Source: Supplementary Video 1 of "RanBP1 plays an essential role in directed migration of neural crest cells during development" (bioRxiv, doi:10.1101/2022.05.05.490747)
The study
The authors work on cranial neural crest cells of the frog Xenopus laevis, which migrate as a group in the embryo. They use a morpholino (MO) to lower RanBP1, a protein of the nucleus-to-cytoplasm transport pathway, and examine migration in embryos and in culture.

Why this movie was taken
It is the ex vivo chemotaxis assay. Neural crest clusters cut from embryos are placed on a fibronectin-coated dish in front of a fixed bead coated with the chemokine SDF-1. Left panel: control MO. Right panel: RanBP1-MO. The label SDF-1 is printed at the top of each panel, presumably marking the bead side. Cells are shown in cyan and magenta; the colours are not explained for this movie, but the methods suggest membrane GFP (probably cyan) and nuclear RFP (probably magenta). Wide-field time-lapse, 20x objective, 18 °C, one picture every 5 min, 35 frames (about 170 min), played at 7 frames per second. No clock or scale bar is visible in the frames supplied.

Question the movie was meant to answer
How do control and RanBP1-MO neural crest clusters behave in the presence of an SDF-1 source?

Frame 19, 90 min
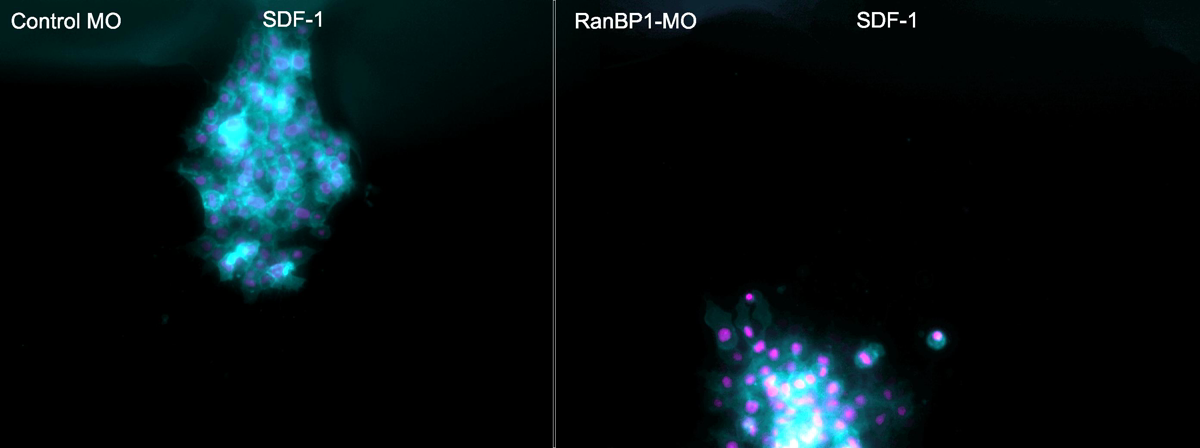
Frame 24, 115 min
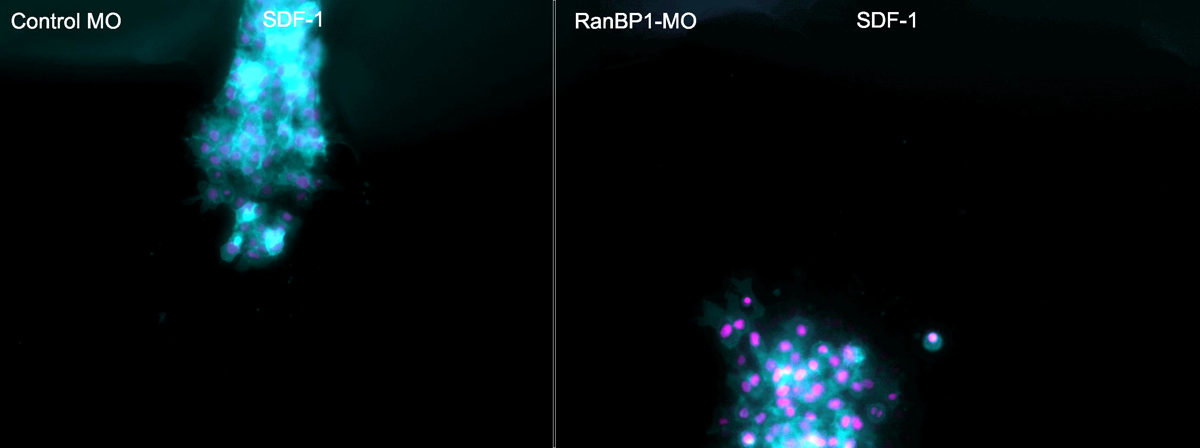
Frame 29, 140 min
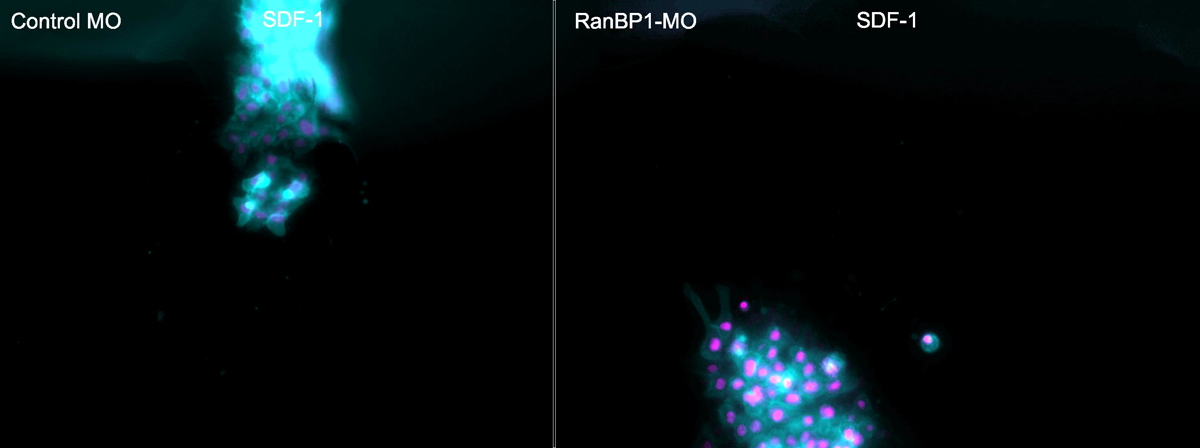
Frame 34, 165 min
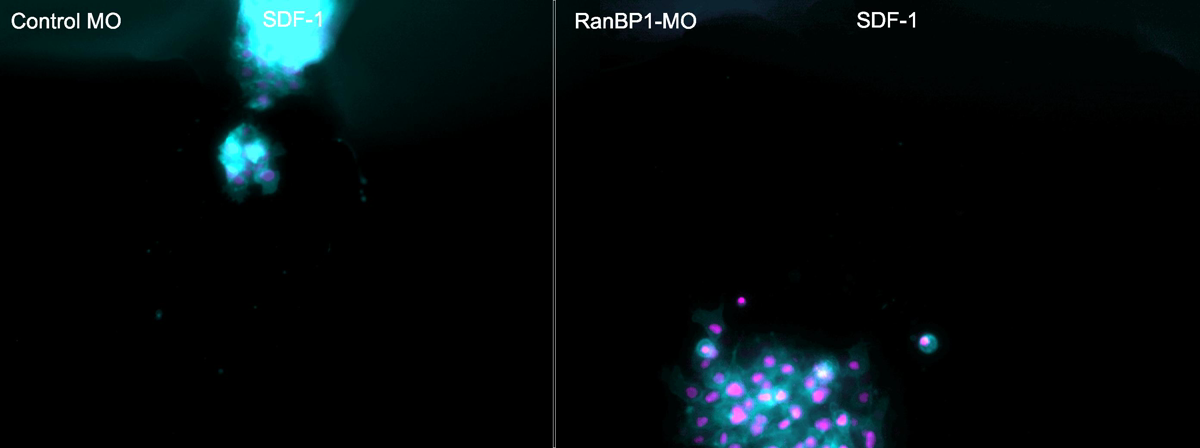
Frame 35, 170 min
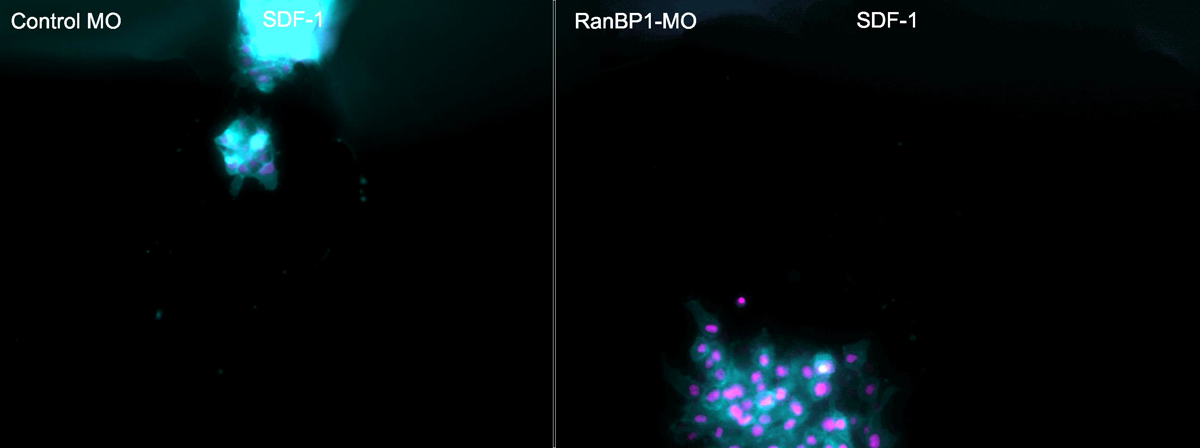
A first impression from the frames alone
Freed rear group veers away from the main group's tail. Seen: after the linker cell leaves, the small group moves toward the bead side but also sideways. The main stream's tail lies toward the opposite side. Specks on the dish hold still, so this is not drift. Inference: if attraction to the tail were steering the group, it should curve toward it. The heading fits an independent response to SDF-1 better, or brief contact inhibition between the parted cells. The notes left chemotaxis and mutual attraction unresolved, and heading is evidence they did not use. Caveat: this covers only two or three intervals, and changes in the group's shape could shift its apparent centre.

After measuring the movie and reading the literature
Freed cell group's sideways drift began before release
In one frog neural crest cluster, a small trailing group moves sideways for one picture interval after breaking free, but it had already been drifting the same way for at least three intervals (15 minutes) while attached and had stopped by the last picture, so its path does not show what steers it.

The decisive tests cannot be run: only one group detaches in SDF-1 (1 of 1 event), the bead is not identifiable, and no receptor block was filmed. What follows is about timing and direction in this one group.

In the control panel a neural crest cluster streams towards the SDF-1 side and leaves about ten cells behind. A linking cell stretches between the parts at frame 32 and has gone to the stream's tail by frame 33. The first reader saw the freed group move up and sideways, away from the tail.

The sideways step is real. Between frames 33 and 34 the outline's centre moves 8 px left at every threshold, and nuclei move 4.0 px left, 6 of 9 leftward. Dish specks creep by only about 1 px. The nuclear shift is half the outline's, so rearrangement contributes.

But the drift did not begin with release. In all 3 intervals from frame 29 to 32, while attached, nuclei moved left (6 of 8, 9 of 9 and 9 of 11), after moving right in the interval before (8 of 9). In the last interval it had stopped: 3 of 10 left, 5 of 10 right. The veer therefore fills one of two intervals after release.

Some measurements favour an effect of release. Step 33->34 is the fastest measured for the group, the largest leftward nuclear step (-6.0 px) is in the interval containing release, and none of 23 earlier steps of the explant's rear from frame 10 is as large. Earlier wander is weak support for chance: leftward two-step shifts this large occur in 3 of 31 windows, 2 of them in this same episode.

Direction does not choose between cues. At frame 33 the tail is almost straight above the group, where the label and stream also suggest the source; the tail then moves right. In the last interval the group heads within about 10 degrees of the tail. Faint processes still lie in the gap.

Figure 5 tracks cells from the front and flanks of this explant; I found no mention of the split. Movies S2 and S3 cannot test it. Efficient Sdf1 chemotaxis by very small neural crest clusters is published (PMC2913244), as is C3a attraction (PMC3272547).

Seen: a leftward drift that spans release and ends. Inferred: a tethered group drifting sideways as it advances. Untested: its cause.

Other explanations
1) Contact inhibition or relaxation as the linker parts (about 20%). For: fastest step and largest leftward nuclear step lie at or just after release; collisions redirect these cells. Against: 3 of 3 attached intervals already go left; the step is also up, towards the tail; the gap to the tail tip stays 49-52 px; faint processes in the gap at frames 34-35 leave full separation unproven.
2) Independent response to SDF-1 explains the sideways part (about 8%). For: the bead cannot be identified, and a dim structure lies up-left. Against: assumed sources under the label or mid-corridor lie +6 to +16 deg, not left; these positions are assumptions.
3) Co-attraction to the tail, said to be contradicted by heading: not excluded. For: at 34->35 the heading is within about 10 deg of the tail, with small protrusions facing it; published range is about 300-500 um. Against: 33->34 heads 20-40 deg away.
4) Drift or shape change only (about 5%). Speck drift is small, and nuclei shift too, but about half as far as the outline at 33->34, so rearrangement inflates the outline shift.
The remainder is unknown.

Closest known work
Nearest: PMC2913244 (passages opened). Small Xenopus neural crest clusters, even of two or three cells, chemotax to Sdf1 as efficiently as clusters of hundreds; colliding cells change direction. Same: a separate small group advancing to SDF-1 is expected. Differs: isolated or reaggregated groups, not one that split from a moving cluster. Left as new: only a one-off sideways drift around a split, without a tested cause.
PMC3272547 (passages opened): C3a co-attraction between explants and of cells to nearby clusters, with C3aR block. Differs: no split group in SDF-1 in the passages read.
PMC12822358 (keyword search; abstract): rear contractility in neural crest chemotaxis; only a reference-list hit. PMC10896796 (keyword search): chemotaxis model, no match on splitting.

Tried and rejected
Panel drift (brightest-spot speck estimate in a check was unreliable). Threshold artefact. Outline-only shift. Linker cell biasing the nuclear means: excluded, result unchanged. My earlier statement that four intervals precede release: corrected to three, since release falls within 32->33. The 19% wander figure as strong support: downgraded. S2 as a matched comparison: its lobes separate without SDF-1 and cannot test heading. Locating the bead: not possible.

